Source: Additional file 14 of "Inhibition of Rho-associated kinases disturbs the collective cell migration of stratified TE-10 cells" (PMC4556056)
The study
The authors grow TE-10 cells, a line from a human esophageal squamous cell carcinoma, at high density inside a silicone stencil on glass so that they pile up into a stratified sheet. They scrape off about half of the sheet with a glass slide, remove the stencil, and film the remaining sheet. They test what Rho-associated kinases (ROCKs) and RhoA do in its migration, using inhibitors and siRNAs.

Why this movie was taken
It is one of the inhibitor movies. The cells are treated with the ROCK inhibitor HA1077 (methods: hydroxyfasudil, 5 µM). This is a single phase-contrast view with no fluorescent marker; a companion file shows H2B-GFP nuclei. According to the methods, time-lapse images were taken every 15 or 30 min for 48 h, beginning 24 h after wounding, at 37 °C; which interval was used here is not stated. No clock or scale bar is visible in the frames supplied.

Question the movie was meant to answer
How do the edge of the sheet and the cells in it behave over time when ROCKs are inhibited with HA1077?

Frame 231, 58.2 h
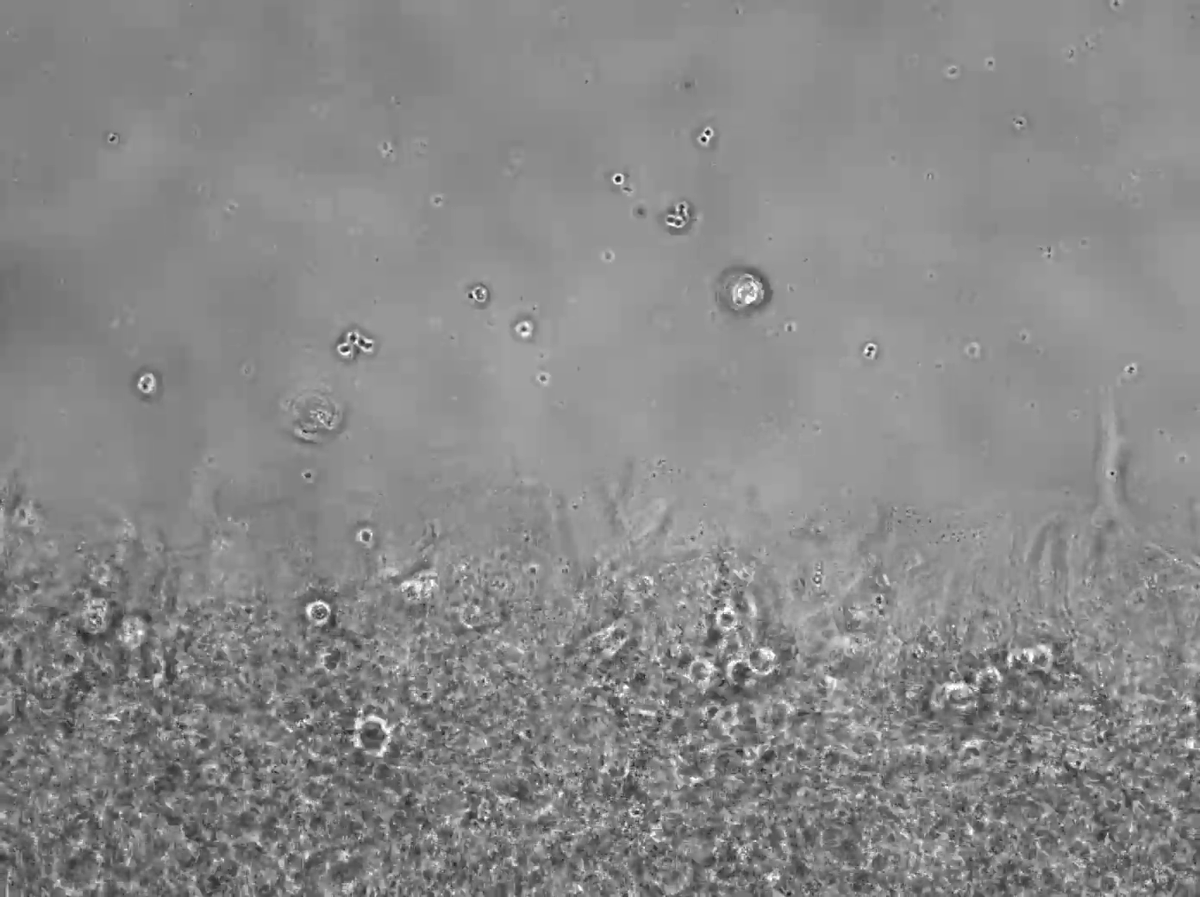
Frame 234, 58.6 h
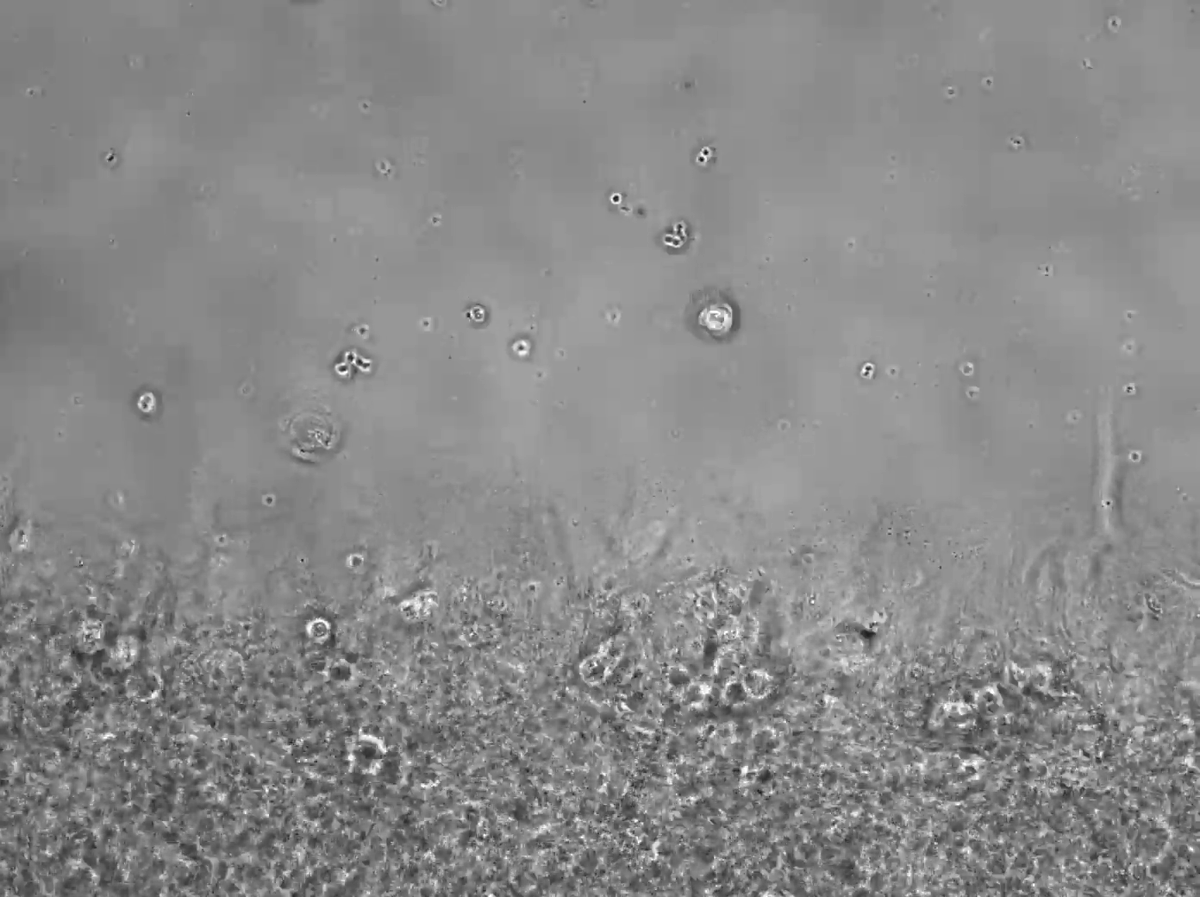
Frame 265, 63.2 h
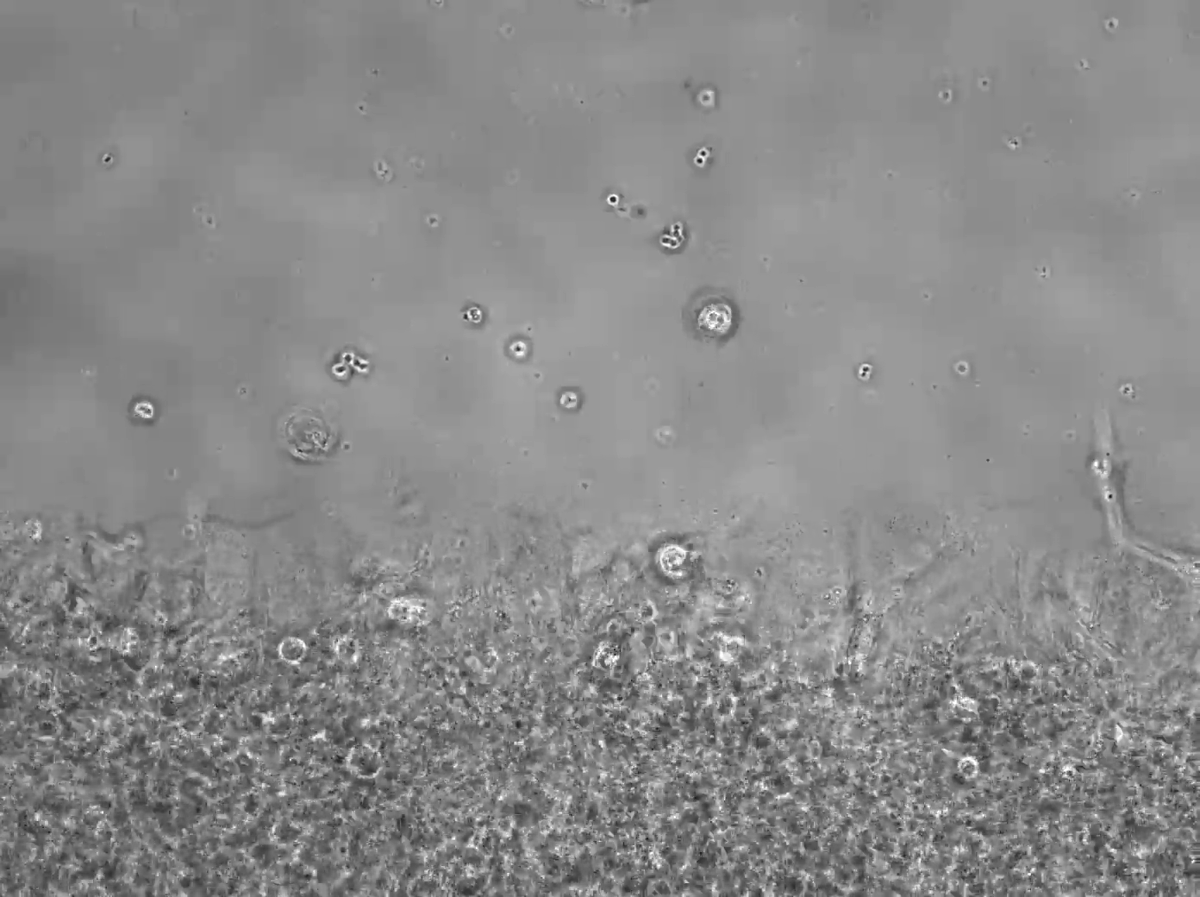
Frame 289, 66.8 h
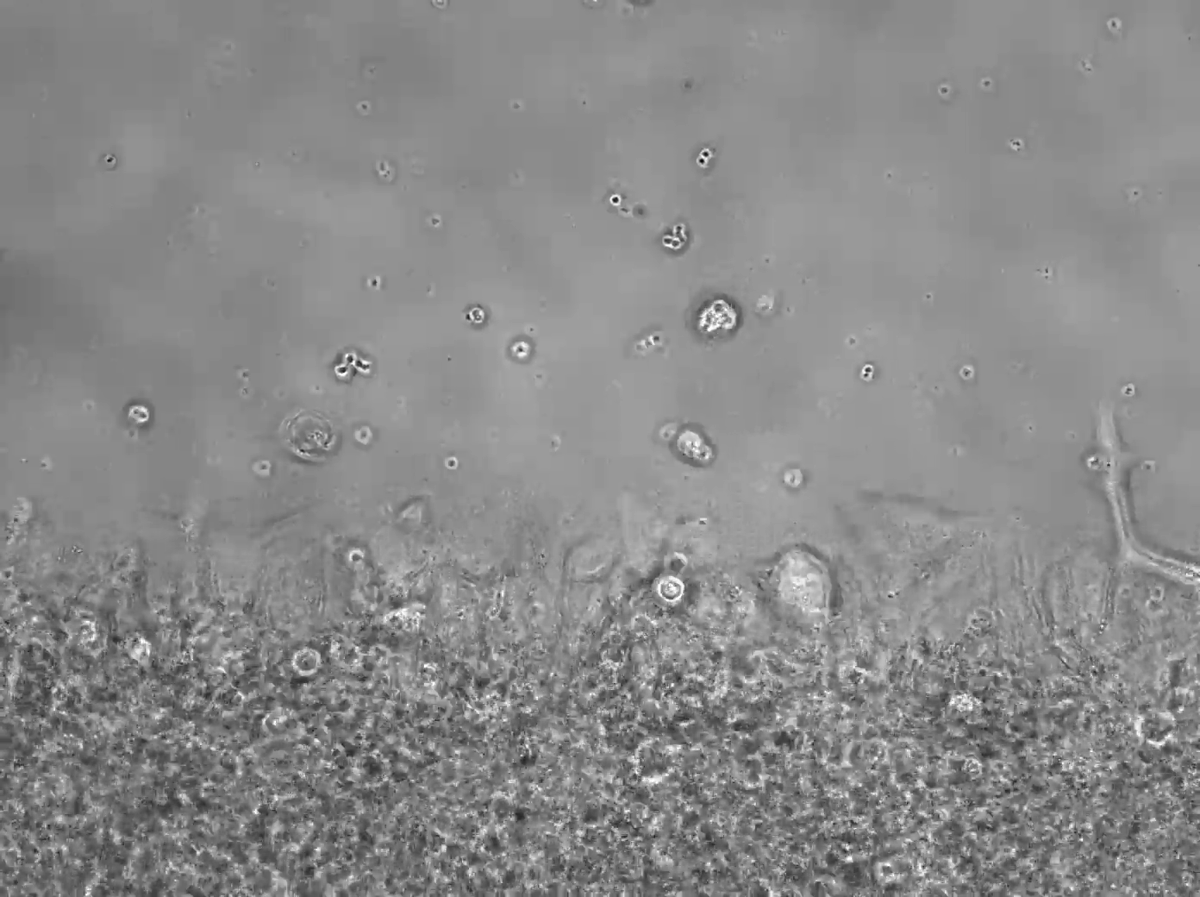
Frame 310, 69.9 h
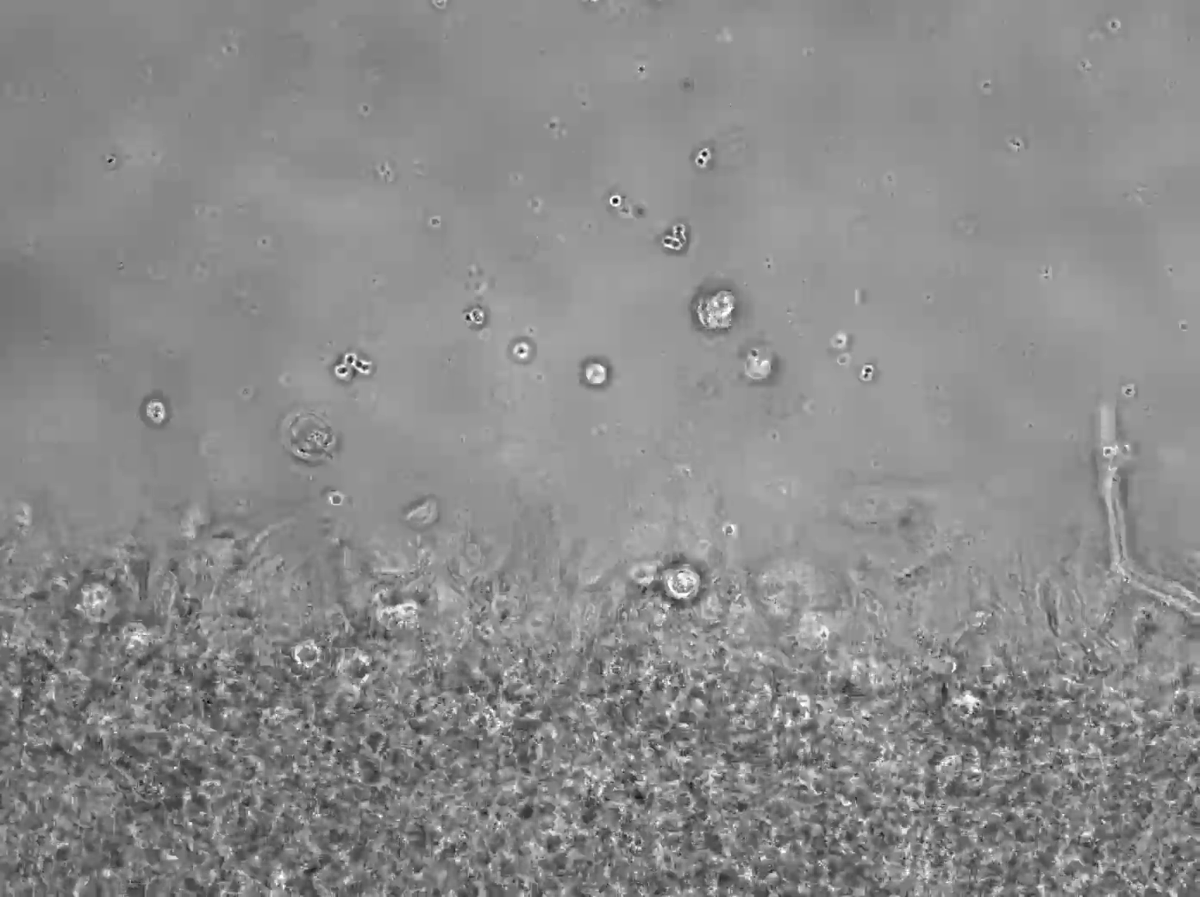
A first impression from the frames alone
A cell abandons a nucleus-free front, which stays put for 18 h. Seen: the stem is present at about 53.6 h and gone by 54.0 h. The compact base respreads at the sheet edge, while a rounded granular patch stays where the head was until 72.0 h. The notes report, from the companion film, one nucleus in the base and none in the head. Known: ROCK-driven contraction helps detach adhesions, and weak contraction leaves long tails at the rear. Here the part left behind is the protruding front, so the nucleated part rejoins the sheet by losing its leading edge. Inference: when adhesions cannot be peeled off, the stem may be the weakest link. The remnant's persistence also raises the question of whether it is a living cytoplast or an adherent ghost.

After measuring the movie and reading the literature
Tethered cell loses its nucleus-free outer end
In one cell of a ROCK-inhibited cancer-cell sheet, the stretched-out outer end, which held no visible nucleus, was cut off and stayed in place on the glass for 18 hours, while the part with the nucleus flattened at the sheet edge; whether the inhibitor caused this is untested.

What could not be tested comes first: no viability dye, no minute-scale imaging and no counts of tether fate with and without HA1077. The remnant's state, the order of rupture and the role of ROCK are therefore inferences from one cell.

The event itself is there. A fan-tipped cell ahead of the margin becomes a dumbbell: a head on the glass, a thin stem and a compact base near the sheet. Real sampling is about 30 min because the file repeats each image. Between two consecutive images, at about 54.0 h, the stem disappears, the bright head becomes a flat granular disc and the base flattens. A faint trace lingers for about two hours.

In the companion H2B-GFP film one nucleus lies in the base before and after, moving only with the stage drift. The head has no comparable signal. A small excess over its surroundings, about 5% of the nuclear level, persists in the patch to the end; it could be glow, autofluorescence or residue. The line was cloned for high H2B-GFP, so an unlabelled nucleus is unlikely but not excluded.

The patch keeps its position for 18 h once the stage shift is removed. Its texture is less fixed than that: correlations over the first 13 h (0.76-0.89) overlap those of the head before the break (0.68-0.82), and only later settle at 0.88. I still favour a dead adherent ghost, because the patch is flat and shows no visible ruffling or crawling, but a quiet cytoplast remains possible. The head had rounded just before the break, so it may have lysed before the stem parted.

It happened in one of two tethers viewed closely in this movie, and in none of four other phase movies, coarsely sampled. ROCK-siRNA cells make long spikes; the one followed left no visible head. Vehicle margins offered no comparable dumbbell, so no rate comparison exists.

The passages read in the source paper and Fig. 3 describe elongated cells and fragmented sheets, not broken cells. The nearest paper opened shows infected endothelial cells snapping at a thin link and leaving an anucleate piece that crawls for hours and then stops. Dendritic cells also rupture when protrusions are not retracted. What is left as new is the geometry: an epithelial margin cell losing its outer end, which then stays put. It is one new case of a known kind.

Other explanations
1. Head lyses first, then the stem empties and the base relaxes (order of events within the explanation above): about 0.45. For: bulb rounding over the last 1-2 h and loss of phase brightness at once. Against: nothing decisive; the 30-min gap hides the order.
2. Head is a second, dim, unlabelled or dead cell joined by a bridge: about 0.1. For: small residual GFP (0.7 level); absence of signal is negative evidence. Against: clones selected for high H2B-GFP, one continuous body from frame 22.
3. A thin link persists after 54.0 h: about 0.05. A faint trace lasts about 2 h, then contrast is at the bare-glass level; sub-resolution threads cannot be excluded.
4. Splice, focus or stage artefact: about 0.02. Debris and nucleus are continuous across 202-203; the stage jump is at 234.
5. Mechanical or medium disturbance broke the stem: about 0.1. Loose floating cells rearranged at the same step; attached debris shifted no more than 3 px.

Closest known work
Nearest: PMC4063953 (opened). HUVECs infected with a Bartonella mutant elongate, the thin connection breaks, and the anucleate fragment migrates for a few hours and then halts. Same: a thin link breaks and leaves a nucleus-free piece. Differs: the rear is lost, bacterial effectors are the trigger, and the fragment is motile at first.
PMC7265309 (opened): dendritic cells with nocodazole, Y27632 plus nocodazole, or Lfc loss rupture; motile pieces with nocodazole, migratory cytoplasts with Lfc loss. With Y27632 alone the passage read describes long unretracted protrusions.
PMC10723291 (opened): worm distal tip cell sheds an enucleate patch after Rac loss.
PMC7842913, PMC7842960 (abstracts only): BepC fragmentation linked to GEF-H1 and stress fibres, i.e. to more contractility, which argues against low ROCK activity being required.
Left as new: only the setting and geometry, one epithelial margin cell losing its outer end, with a remnant that does not move.

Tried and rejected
Texture correlation as a vitality test: not decisive (numbers under observation); debris references were partly mistracked after floaters passed, so the stage shift near 234 was taken from the patch, margin and nucleus steps. A granular disc ahead of the Y27632 margin is a daughter cell just after division. A granular lobe on a thin neck in a vehicle movie moved and was absorbed into the margin. The right-edge tether in this movie stayed attached to the end. A ROCK-siRNA spike faded or withdrew without a visible stranded patch.

